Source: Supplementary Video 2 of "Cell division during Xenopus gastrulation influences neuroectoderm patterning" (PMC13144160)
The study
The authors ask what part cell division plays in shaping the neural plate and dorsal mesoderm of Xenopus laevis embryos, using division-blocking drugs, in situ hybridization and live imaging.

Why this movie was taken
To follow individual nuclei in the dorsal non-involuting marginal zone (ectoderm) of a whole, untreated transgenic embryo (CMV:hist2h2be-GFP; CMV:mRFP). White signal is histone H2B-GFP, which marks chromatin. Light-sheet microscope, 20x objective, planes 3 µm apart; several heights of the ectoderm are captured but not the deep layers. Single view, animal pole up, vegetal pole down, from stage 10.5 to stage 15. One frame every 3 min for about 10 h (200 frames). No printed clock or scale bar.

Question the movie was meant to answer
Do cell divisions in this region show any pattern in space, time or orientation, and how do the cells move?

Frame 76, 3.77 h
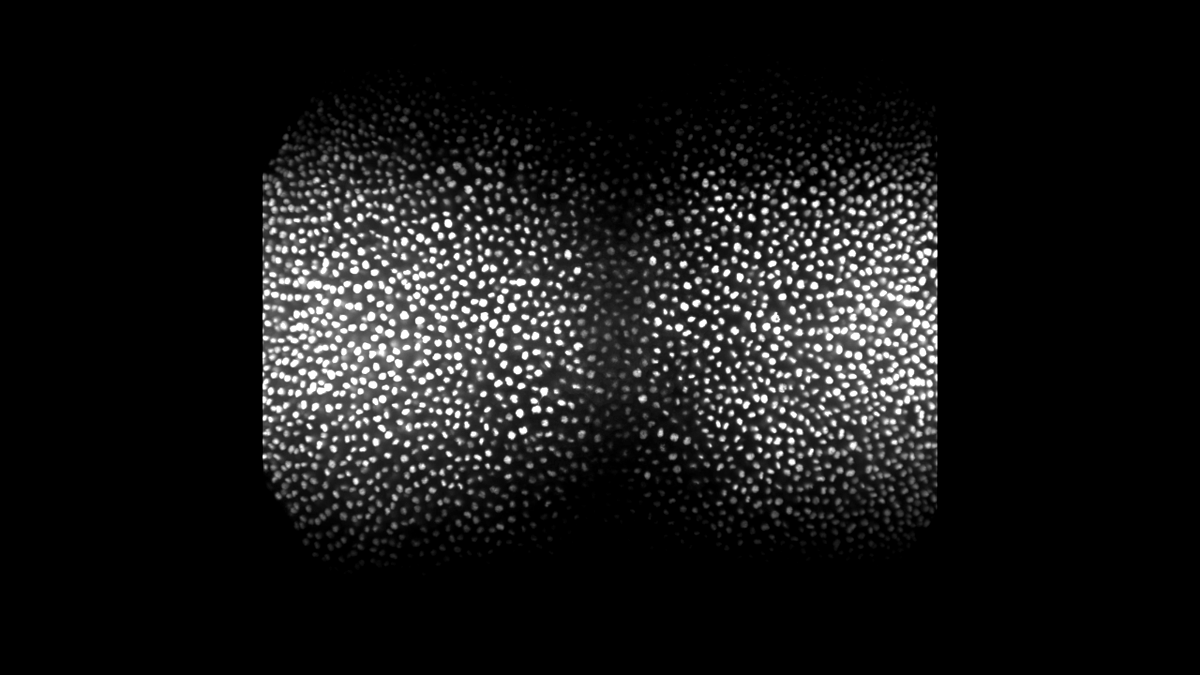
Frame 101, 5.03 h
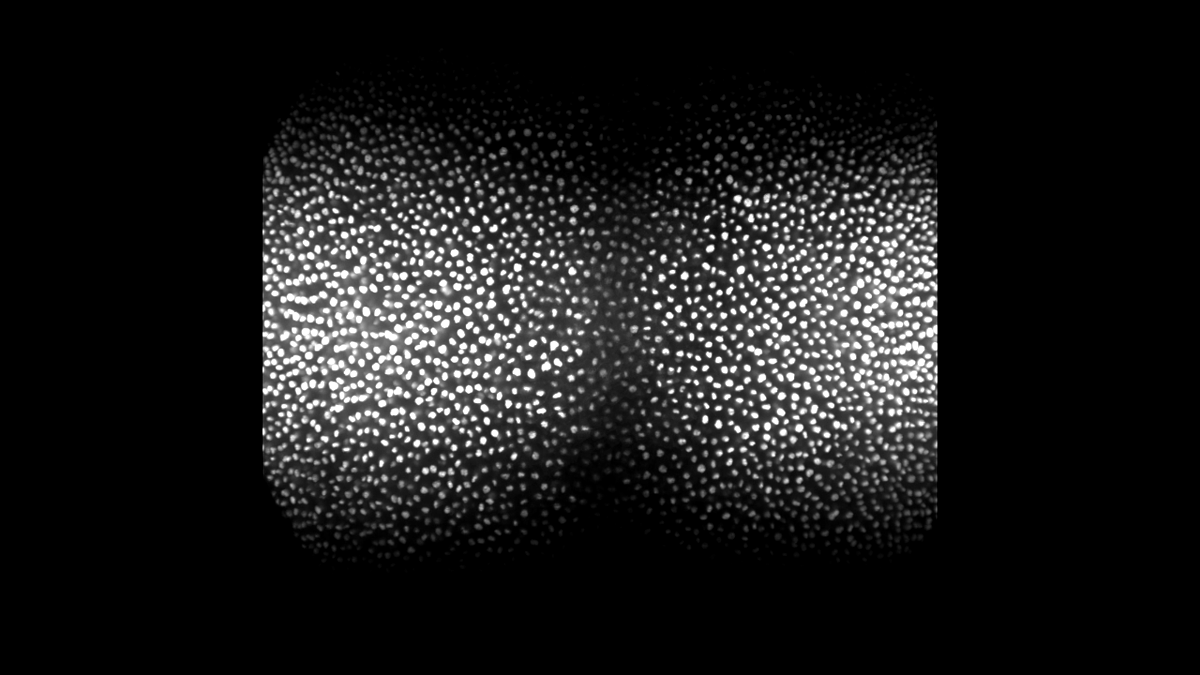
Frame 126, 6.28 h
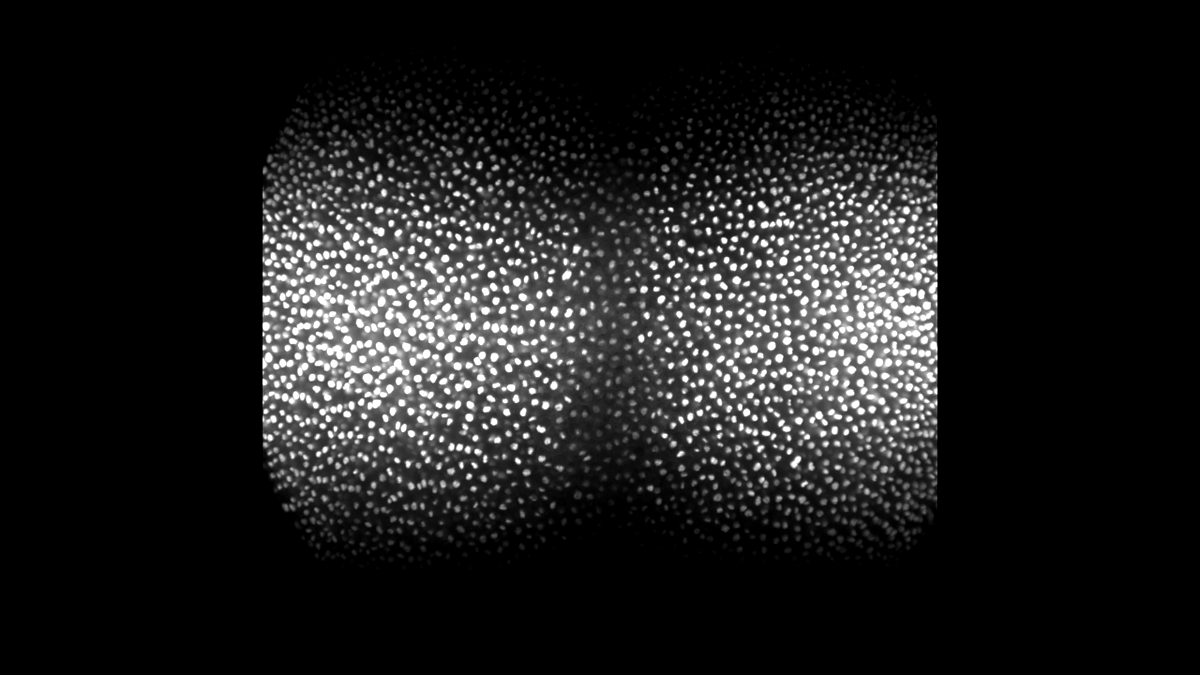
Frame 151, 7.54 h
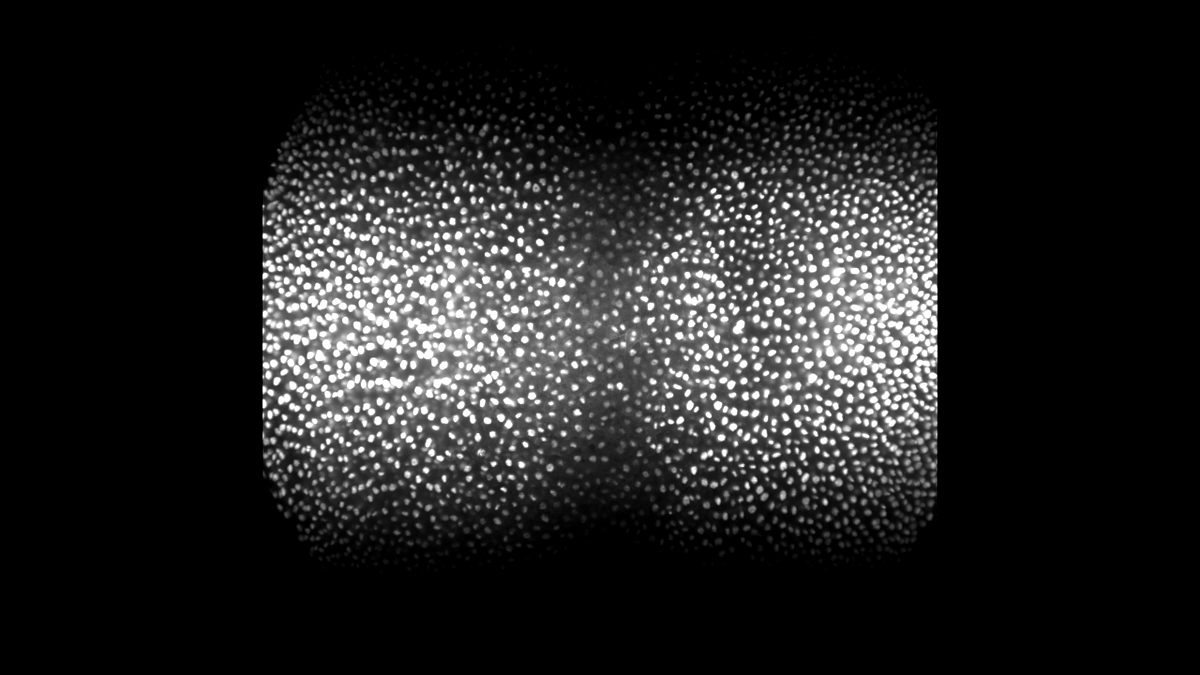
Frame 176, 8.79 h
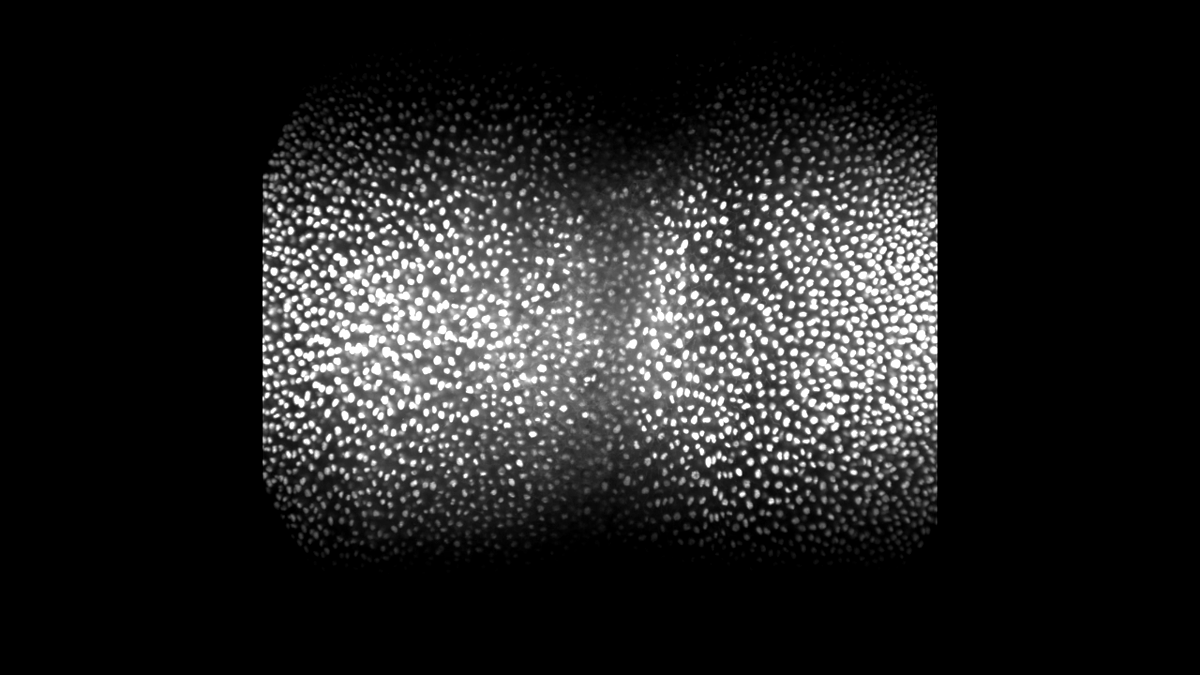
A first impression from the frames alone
Convergence switches on abruptly as the shared animalward motion peaks. The earlier measurements put narrowing at 2-4% per hour until about 5.8 h, then about 14% per hour by 6.0-6.2 h, with the flanks moving in opposite mediolateral directions. The animalward drift accelerates to its movie maximum at about 6.3 h. A gradual rise in polarized intercalation would not be expected to switch on this sharply. Possible causes (inference) are blastopore closure changing the boundary load, mesoderm arriving beneath the plate, or a mechanical restraint being lost as the embryo rolls. The drift later fades while convergence accelerates, so the roll could be a trigger or a coincidence but is not the continuing driver.

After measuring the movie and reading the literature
Frog back narrowing: gradual overall, with a jerk
In one frog embryo the back seems to start narrowing suddenly at about six hours, but part of that jump is a roughly 20-minute surface shrinkage seen at once on all three filmed sides; the lasting narrowing and lengthening builds over about 1.6 hours across the sheet, although some posterior patches left of the midline do speed up within about half an hour.

Tests that would settle this could not be run: no depth data to correct curvature, no second embryo filmed the same way, no view of blastopore or cavities, no perturbation. One test also came out partly against me. When posterior tissue is followed as it moves, the lasting rise in narrowing-with-lengthening (shear) takes 0.35 to 2.8 h; 8 of 10 rising patches are slower than a simulated step, but 2 are not, and 5 rise in under 0.8 h. A fast local onset left of the midline, near 5.9 h, therefore remains possible.

What is seen: as gastrulation ends, side-to-side strain rate goes from -3.7 to -15.6 %/h at frames 122-128, as nuclei stream fastest towards the animal pole. The first reader's jump is in the pixels. It does not last: narrowing rebounds to -8.3 at frames 129-133, in 21 of 24 patches, then climbs to -18. In the same frames area growth falls in 69 of 72 patches across the dorsal and two ventral views of the same embryo. Only one cluster among 168 windows shows this on all three views. The dip is mediolateral dorsally and animal-vegetal ventrally, so it is no single change of magnification. Dorsal nuclei rise while ventral nuclei descend, as in a roll.

Averaged over the sheet, shear rises over 1.66 +/- 0.16 h, centred on 5.92 h; a true step would fit as at most 0.05 h. Part of this smoothness comes from staggered local rises, and part of the rise in fixed windows from tissue carried upward. Animal-side moving patches give no usable rise, 0 of 6, so the claim is confined to posterior dorsal tissue. Shear and drift reach half-rise at the same frame, and shear outlasts drift: they rise together, but no trigger can be named.

In Video 1, apparently another embryo, convergence ramps smoothly after the vegetal plug leaves view, although tracking there is poorer. The abrupt step thus recurs in 0 of 1; the pulse is known from 1 embryo.

The build-up fits progressive, posterior-first planar polarity from stage 12.5, the nearest opened result, posterior convergent extension and steadily rising explant forces. The source paper shows narrowing and tracks, not rates, roll or pulse. The pulse's cause is untested: fluid redistribution is conceivable, but described excretion comes after stage 20, and slipping in agarose is equally open. I score the finding as mostly ordinary convergent extension, sharpened by a short jerk.

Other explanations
A. True abrupt onset. Sheet-wide: about 7% (partial reversal in 21 of 24 patches; no usable rise in the 6 animal-side moving patches). Local, in posterior tissue left of the midline at about 5.9 h: about 25% (5 of 10 patches under 0.8 h; patches overlap, so they are not independent).

B. Projection or curvature artefact of the roll. A rigid roll about the mediolateral axis leaves mediolateral separation unchanged in an orthographic view (inference), and exx stays high as drift fades. About 5% as main cause for exx; shear includes eyy, which curvature can affect. The needed 3D correction cannot be run on projected frames.

C. Release by blastopore closure. Timing is compatible: 6 h is stage 12.5. In Video 1 the vegetal plug leaves view by about frame 40-44 and convergence follows. The blastopore is not visible in this movie, so untested. About 25% as a contributor.

D. Roll triggers convergence. Same half-rise frame, 118.5: no order can be assigned. About 10%; immobilisation would be needed.

E. Falling mitosis. Divisions drop after 6 h; hourly bins cannot test it. About 5%.

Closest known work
Nearest: PMC8325942 (opened, passages read). Planar polarity proteins appear progressively in the Xenopus neural plate, in few cells at stage 12.5, posterior first, needing a dorsal-lip cue. Same stage and posterior bias; it measures protein rather than strain. What is left as new here is only the timing curve in one embryo and the brief pulse.

PMC9340557 (opened, passages): tracked neural plate, convergent extension is posterior; imaging starts at stage 12.5-13, so onset is not covered.

PMC5896886 (opened, passages): explants converge about 10 %/h with steadily rising force. Supports gradual build-up; no pulse in the passages read.

PMC10182286 (opened, passages): blastocoel fluid moves to the archenteron; normal excretion after stage 20; puncture at stage 14 contracts the archenteron. Makes a fluid cause conceivable, but the timing differs.

PMC8481280 (abstract only): strain-rate maps of zebrafish convergence and extension.

PMC13144160: source paper, opened.

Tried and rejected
Sheet-wide abrupt switch: rejected, but a fast local onset is not rejected. Apparent delay of the rise towards the animal side in fixed windows: not kept, because following moving tissue shows no usable animal-side rise, so it may be advection. Splices, tracking failure and single global scaling: rejected. Outline size: too noisy, several px scatter. Video 1 logistic midpoint unconstrained, 82 +/- 33 frames, so only smoothed values used; values after frame 85 ignored because of folding and poor linking. Many patch fits fail or have infinite errors and were not used. Not runnable here: curvature correction in 3D, more embryos, immobilisation, blocking convergent extension, filming the blastopore and cavities.

